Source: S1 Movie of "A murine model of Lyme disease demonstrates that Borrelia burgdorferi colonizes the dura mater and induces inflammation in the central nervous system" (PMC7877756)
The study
The authors infect laboratory mice with Lyme disease bacteria and examine the meninges and brain at several times afterwards, using microscopy, culture, histology and gene expression.

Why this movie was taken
It complements antibody staining of fixed tissue by imaging fresh, unfixed dura mater. A C3H mouse was infected for 7 days with B. burgdorferi strain 297 expressing GFP. The skullcap with attached dura was removed, inverted and covered in PBS, then imaged at once by two-photon microscopy (910 nm, 25x water lens, zoom 3). Single panel: green is GFP (bacteria); blue is second harmonic signal from collagen (connective tissue). Blood vessels are not labelled. Methods give 5.43 s per frame; the caption says a two-minute movie, which roughly fits the 25 frames here, although Methods mention 40 frames per sequence. No clock or scale bar is printed. Pixel size is uncertain: 165 nm in Methods, "135" without a unit in the caption.

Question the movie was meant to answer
Where are GFP-labelled bacteria in the fresh dura, and what, if anything, do they do over time?

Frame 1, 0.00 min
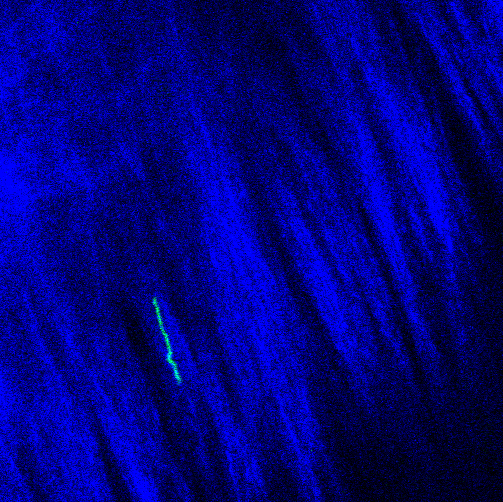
One spirochete is sharply in view in the dura mater, the tough outer meninx, whose fibroblasts lay down dense collagen in sheets and bundles. Here the collagen, seen by its own second harmonic signal, runs in roughly parallel bundles separated by darker gaps that may hold cells, vessels, fluid or matrix that gives little signal. The GFP-expressing *B. burgdorferi* is one long, thin cell, aligned with the neighbouring bundles and lying beside a faint one. Its outline is gently wavy with a sharper kink toward one end, as expected of a flexible cell shaped by its internal flagella. A very faint GFP haze in a distant gap between bundles, close to the noise, could be a second cell out of focus.

In other work, these bacteria swim by rotating flagella enclosed between the inner and outer membranes; the rotation sends bending waves along the whole body, letting it push through dense matrix. They reach distant tissues through the blood, and at day 7 infection is usually still disseminating.

The film asks whether bacteria in fresh dura are alive and moving, and whether collagen guides or holds them. Alignment suggests the cell occupies a space between fibres, though with vessels unlabelled, a position inside a vessel cannot be excluded. One frame cannot show motility, and because the skullcap is excised, there is no blood flow to carry the cell.

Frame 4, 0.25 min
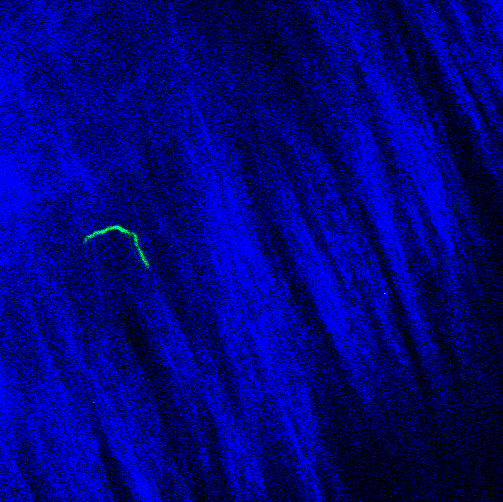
The spirochete is alive and swimming: in about 16 seconds it advances somewhat more than its own body length through the dura while the collagen bundles stay in place, so tissue drift cannot explain the movement. It first glides along the bundle axis, then its leading end swings sharply sideways into a region of weaker collagen signal and starts curving back. The rest of the body follows much the same track, sliding through a bend that stays near one spot in the tissue. That snake-like passage suggests the cell is steered by a confined path or local obstacle, and that the bundles do not strictly hold it.

The thrust probably comes from its internal flagella, whose waves are too fast to resolve at this frame rate; the earlier kink has straightened, so it was transient. Passive flow is less likely without circulation, but a vessel-bounded path remains possible. The body keeps roughly its full visible length, so it is travelling mostly within the imaged plane.

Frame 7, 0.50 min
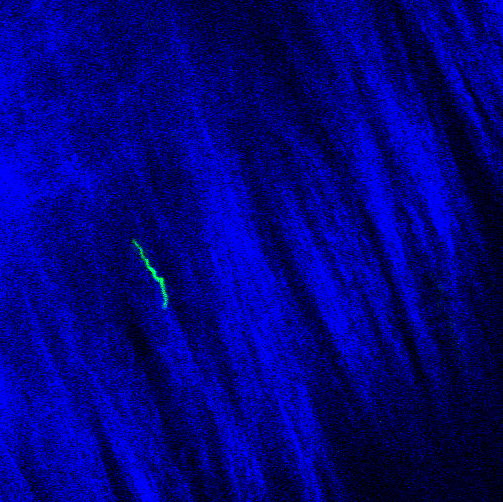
The spirochete reverses: it first slides farther into the weak-collagen region, then between about 0.33 and 0.42 min backs out, its former trailing end now leading. It does not turn its body around. It retreats about one body length in 10 seconds, passing through the same stationary bend until it lies nearly straight along the bundle axis again, beside the faint bundle. This retracing strengthens the case for a defined path through the matrix, and the reversal argues against steady flow or drift.

In other work, *Borrelia* anchors flagellar motors near both poles, which turn in opposite senses during a run; when both switch, the cell swims the other way (PMC5318424). That probably happened here, whether spontaneously, through chemotactic signalling or after meeting resistance. The leading tip dimmed just before the reversal, perhaps dipping out of focus, but no obstacle is visible. Tight undulations along the retreating body fit flagella-driven bending, though frames this far apart cannot follow the waves.

A second, much dimmer spirochete swims in a distant gap between bundles. It lies straight along the gap, is about as long as the first, and both its ends advance together by roughly half its length between 0.25 and 0.50 min. It is probably mostly out of focus.

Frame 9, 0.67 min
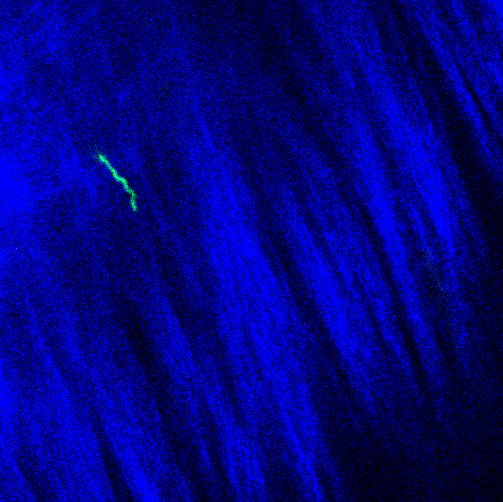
The spirochete reverses a second time, between 0.50 and 0.58 min, so its retreat lasted only about 10 seconds. The end that led the original run leads again, and the other end moves to almost exactly where the leading end of that run's direction had been 5 seconds earlier. This time the cell does not enter the weak-collagen pocket it had backed out of. It passes that bend and takes a different way, first along the bundles and then toward a broader area of stronger collagen signal. Backing out and trying again is therefore directly visible here, although whether the matrix, a chemical cue or chance chose the new route is not.

The cell covers nearly one body length in the first 5 seconds, then only about a third in the next 5. If the stated 165 nm pixel is right, it is roughly 14 µm long and its fast phase is about 2 µm/s. In mouse ear skin, these bacteria reach 4 µm/s, often reverse every few seconds, and reverse more often near visible obstacles (PMC2408724). The slowing could reflect denser matrix, transient adhesion or a motor pause, but the leading tip blurs and the visible body shortens, so it may be tilting out of the focal plane.

The dimmer second cell keeps advancing straight along its gap, then nearly stops by 0.67 min.

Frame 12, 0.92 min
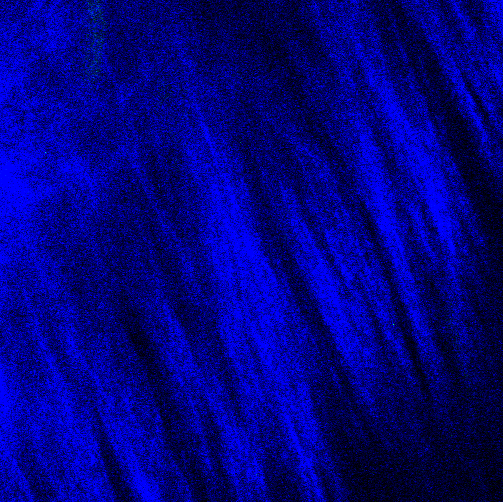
The spirochete swims out of the focal plane, probably to another depth in the dura, without reversing again. At 0.75 min only its trailing end is sharp, near where its leading tip had been 5 seconds earlier, while the body ahead is faint and broadened. By 0.83 min the whole cell is dim. The fading passes from front to back while the collagen stays in focus, so a tilted, advancing cell explains it better than GFP loss or focus drift. This supports the earlier suspicion of tilting; whether it moves deeper or shallower is unknown.

Its advance is uneven: a little over half a body length, then less, then about two-thirds, leaving its front at or beyond the field edge. The slower step could be resistance, or hidden movement in depth. Rather than entering the strong-collagen area, it turns more nearly parallel to the bundles, probably following a gap between layers, though a vessel remains possible.

The second spirochete reverses twice in the same interval. It backs down its gap by about three-quarters of its length between 0.67 and 0.83 min, fading as it goes, then starts forward again by 0.92 min, without bending or turning round. The two cells move in opposite directions at times, so neither bulk flow nor tissue movement can account for both.

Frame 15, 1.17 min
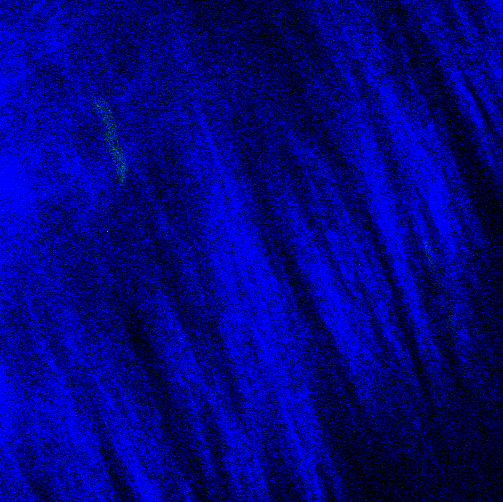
The spirochete reverses a third time, between 0.92 and 1.00 min, and swims back into the focal plane, again without turning its body around. The end that was trailing at 0.92 min now leads. It moves back about a quarter to a third of its body length in each of the first two 5-second steps, then about twice as far by 1.17 min. The slow start may mean a gradual recovery after the motors switched, resistance, or movement partly in depth.

The leading half sharpens first, at 1.08 min, and most of the body is clearer by 1.17 min, nearly parallel to the bundles. This mirrors the earlier front-to-back fading, supporting a sloping route through the dura and arguing against GFP loss. The cell returns along roughly the same corridor, though not exactly on its old line, so the space is probably somewhat wider than the cell. Shuttling probably lets a cell in tight matrix back out and try other routes, though no obstacle or chemical cue is visible.

The second spirochete swims steadily the opposite way along its gap, by about a fifth of its length every 5 seconds, and brightens as it advances. Its straight, fixed line suggests a narrow channel between bundles that also slopes through the focal plane.

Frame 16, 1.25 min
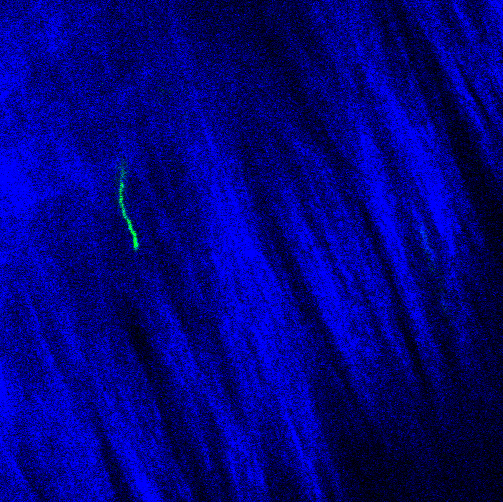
The spirochete keeps swimming in the direction it took after its third reversal, and it is coming back into the focal plane. It advances about three-quarters of its visible body length in 5 seconds, slightly more than in the previous step, so it has recovered from the slow start. Its trailing end now lies close to where its leading tip was, and the body curves gently between them, again fitting movement along a track.

The leading half is sharp and bright while the tail remains dim and blurred, so the cell is still tilted. This brightening strengthens the case that the earlier dimming was a change of depth rather than loss of GFP.

The second spirochete also keeps swimming, by nearly a fifth of its length, and has now gone farther along its gap than on its previous forward run. Its leading end is its brightest and narrowest part and the rest is dim, so it too is probably tilted, with the front nearest the focal plane.

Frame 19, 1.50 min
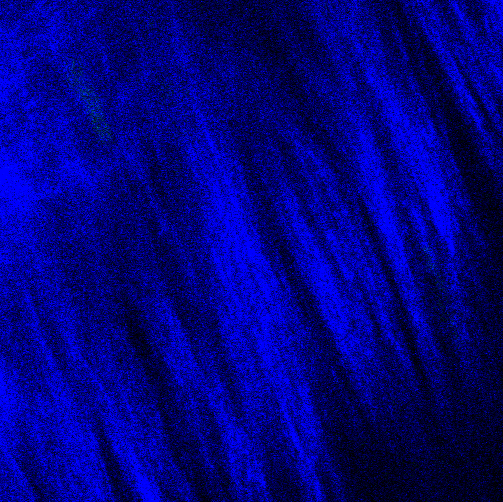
The spirochete reverses a fourth time, between 1.33 and 1.42 min, and swims back down a sloping route, again without turning around. By 1.33 min its whole body is in focus, but the leading end has advanced only a fraction of a body length and is sharply kinked near where its tip lay 5 seconds earlier. The rear has moved farther than the front, so the cell is bent and somewhat shortened end to end. The front may have met resistance, or the kink may be a flex, which in other work occurs when the motors at the two ends turn in the same sense and the run stops (PMC5318424). No obstacle is visible.

By 1.42 min the cell has retreated about one body length, its new tail near where the other end had been, followed by roughly half a length more. The new front dims first, then the whole cell, repeating the earlier departure from focus. Its front is beginning to veer aside from the earlier line of exit, so the corridor may fork or widen.

The second spirochete reverses twice within this interval: it backs off by about a third of its length by 1.42 min, then swims forward again by 1.50 min. Its reversals do not keep time with those of the first cell, so each probably switches independently.

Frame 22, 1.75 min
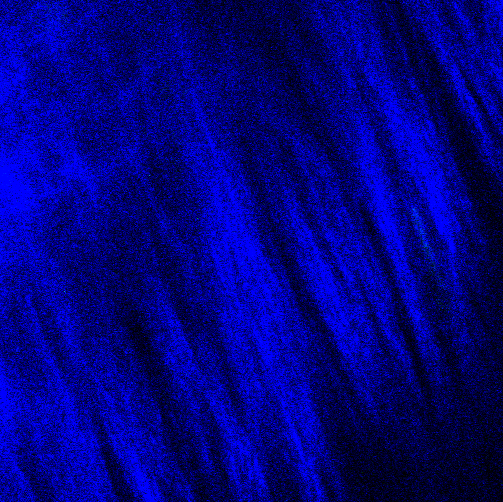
The first spirochete continues along its course since the fourth reversal and swims out past the edge of the imaged field. It advances about half its body length by 1.58 min, dim and blurred, and somewhat farther by 1.67 min, when roughly its rear two-thirds remains. At 1.75 min a short, very faint rear segment is still crossing the edge. The front is lost before the rear while the collagen stays sharp, so an advancing cell explains this better than death or GFP loss. It also blurs further, so it is moving away from the focal plane as well. This exit diverges from its earlier one by about a third of a body length, so it has not simply retraced the earlier route; the space may branch or be wider than the cell.

The second spirochete swims farther along its gap than on either earlier forward run, by about a fifth of its length and then less, and stops between 1.67 and 1.75 min. It is brightest here, with its front end sharpest. Whenever it returns to the same place it regains about the same brightness, so its dimness reflects depth along a fixed sloping track rather than bleaching or failing GFP. The pause could be a motor pause, adhesion or resistance at the front.

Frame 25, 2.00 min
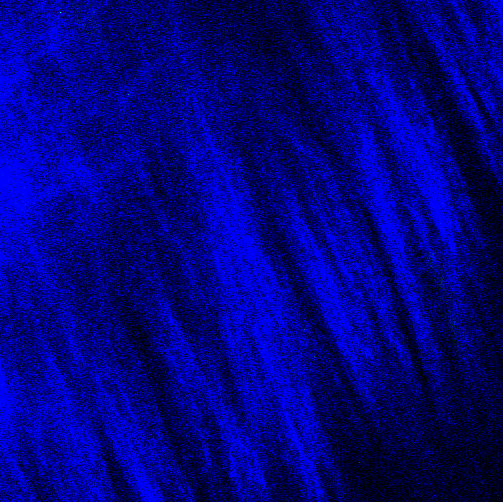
The second spirochete reverses again after its pause: between 1.75 and 2.00 min it backs down its gap by nearly half its length, fastest between 1.83 and 1.92 min. It dims as it goes but stays in view to the end, straight and of nearly constant length, with both ends moving together. The collagen shifts by far less, so this is swimming, and the dimming is expected from its return to the more out-of-focus part of its track.

The first spirochete is out of view at 1.83 and 1.92 min. At 2.00 min a faint, blurred, elongated GFP signal enters at the same edge of the field, nearer to the route the first cell used at 0.92 min than to its latest exit. It is probably the first cell coming back after reversing out of sight, but a single frame cannot exclude a third bacterium.

The film therefore ends with two live, motile *B. burgdorferi* that swim without blood flow and reverse repeatedly, one wandering between bundles and one shuttling along a single gap. That supports bacteria exploring dural matrix at day 7, although with vessels unlabelled, an extravascular position remains probable rather than shown. In fixed dura from a later stage of infection, bacteria lay mostly at or near vessels, with some away from them (PMC5933741).

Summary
The dura's collagen bundles form a scaffold with gaps, and *B. burgdorferi* moves through it under its own power, probably driven by flagella enclosed beneath its outer membrane. The first spirochete lay along the bundles at 0.00 min, then swam more than a body length by 0.25 min, veering into a weak-collagen region. It reversed between about 0.33 and 0.42 min without turning around and slid back through the same bend. It reversed again between 0.50 and 0.58 min, but passed that bend and took a different route, leaving focus by 0.83 min while the collagen stayed sharp. A third reversal, between 0.92 and 1.00 min, brought it back into focus by 1.25–1.33 min. After kinking at 1.33 min, it reversed a fourth time and swam out past the field edge, its last trace at 1.75 min. A faint signal entering at 2.00 min is probably the same cell returning. A second, dimmer spirochete, clear from about 0.25 min to the end, shuttled straight along one gap between distant bundles. It reversed five times, at about 0.7, 0.9, 1.3, 1.45 and 1.8 min, and was brightest at 1.67–1.75 min. The collagen moved little throughout.

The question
The movie answers it largely. It shows that GFP-expressing spirochetes in fresh day-7 dura are alive and motile: compare 0.00, 0.25 and 0.42 min for the first cell's run and first reversal, 0.50 and 0.58 min for the second, and 0.67, 0.83 and 1.25 min for the second cell's shuttling. Both travel among collagen bundles, often parallel to them, and change depth. Circulation had stopped, and the cells reversed at different times, so neither blood flow, residual fluid flow nor tissue drift explains both. In mouse ear skin too, these bacteria translate back and forth and often reverse every few seconds (PMC2408724). A location outside vessels is probable but unproven, because vessels are unlabelled; in fixed dura from late infection, most bacteria lay at or near vessels (PMC5933741). Two cells in one field cannot show how common this behaviour is, or whether it occurs identically in a living mouse.

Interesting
1. The first spirochete backed out of one pocket and then took another way, and its two exits diverged, while the second kept to one straight line. The matrix may therefore offer both branching spaces and narrow channels, though a vessel could also confine a cell. Confidence is moderate. Fast volumetric imaging with vessel and lymphatic labels would map the tracks; collagenase treatment would test the matrix's role.

2. The first cell kinks and its front nearly stalls just before its fourth reversal, and the second cell nearly stops before two of its reversals, so resistance might promote reversal. In other work, the spirochete *Leptospira* reverses more often when one end is in gel (PMC7434897). Confidence is low: no obstacle is visible, and spontaneous motor switching fits too. Imaging many cells at high frame rate in dura and in gels of defined pore size, with wild-type and chemotaxis mutants such as *cheA2*, would separate these explanations.

3. The second cell's forward runs each ended farther along the gap, so it made net progress of more than its own length despite five reversals. This could be a bias between forward and backward runs, or chance. Confidence is low, from one cell in two minutes. Tracking many cells in three dimensions for longer, including adhesin mutants such as those lacking decorin-binding proteins, would test whether bias or transient adhesion shapes such progress.

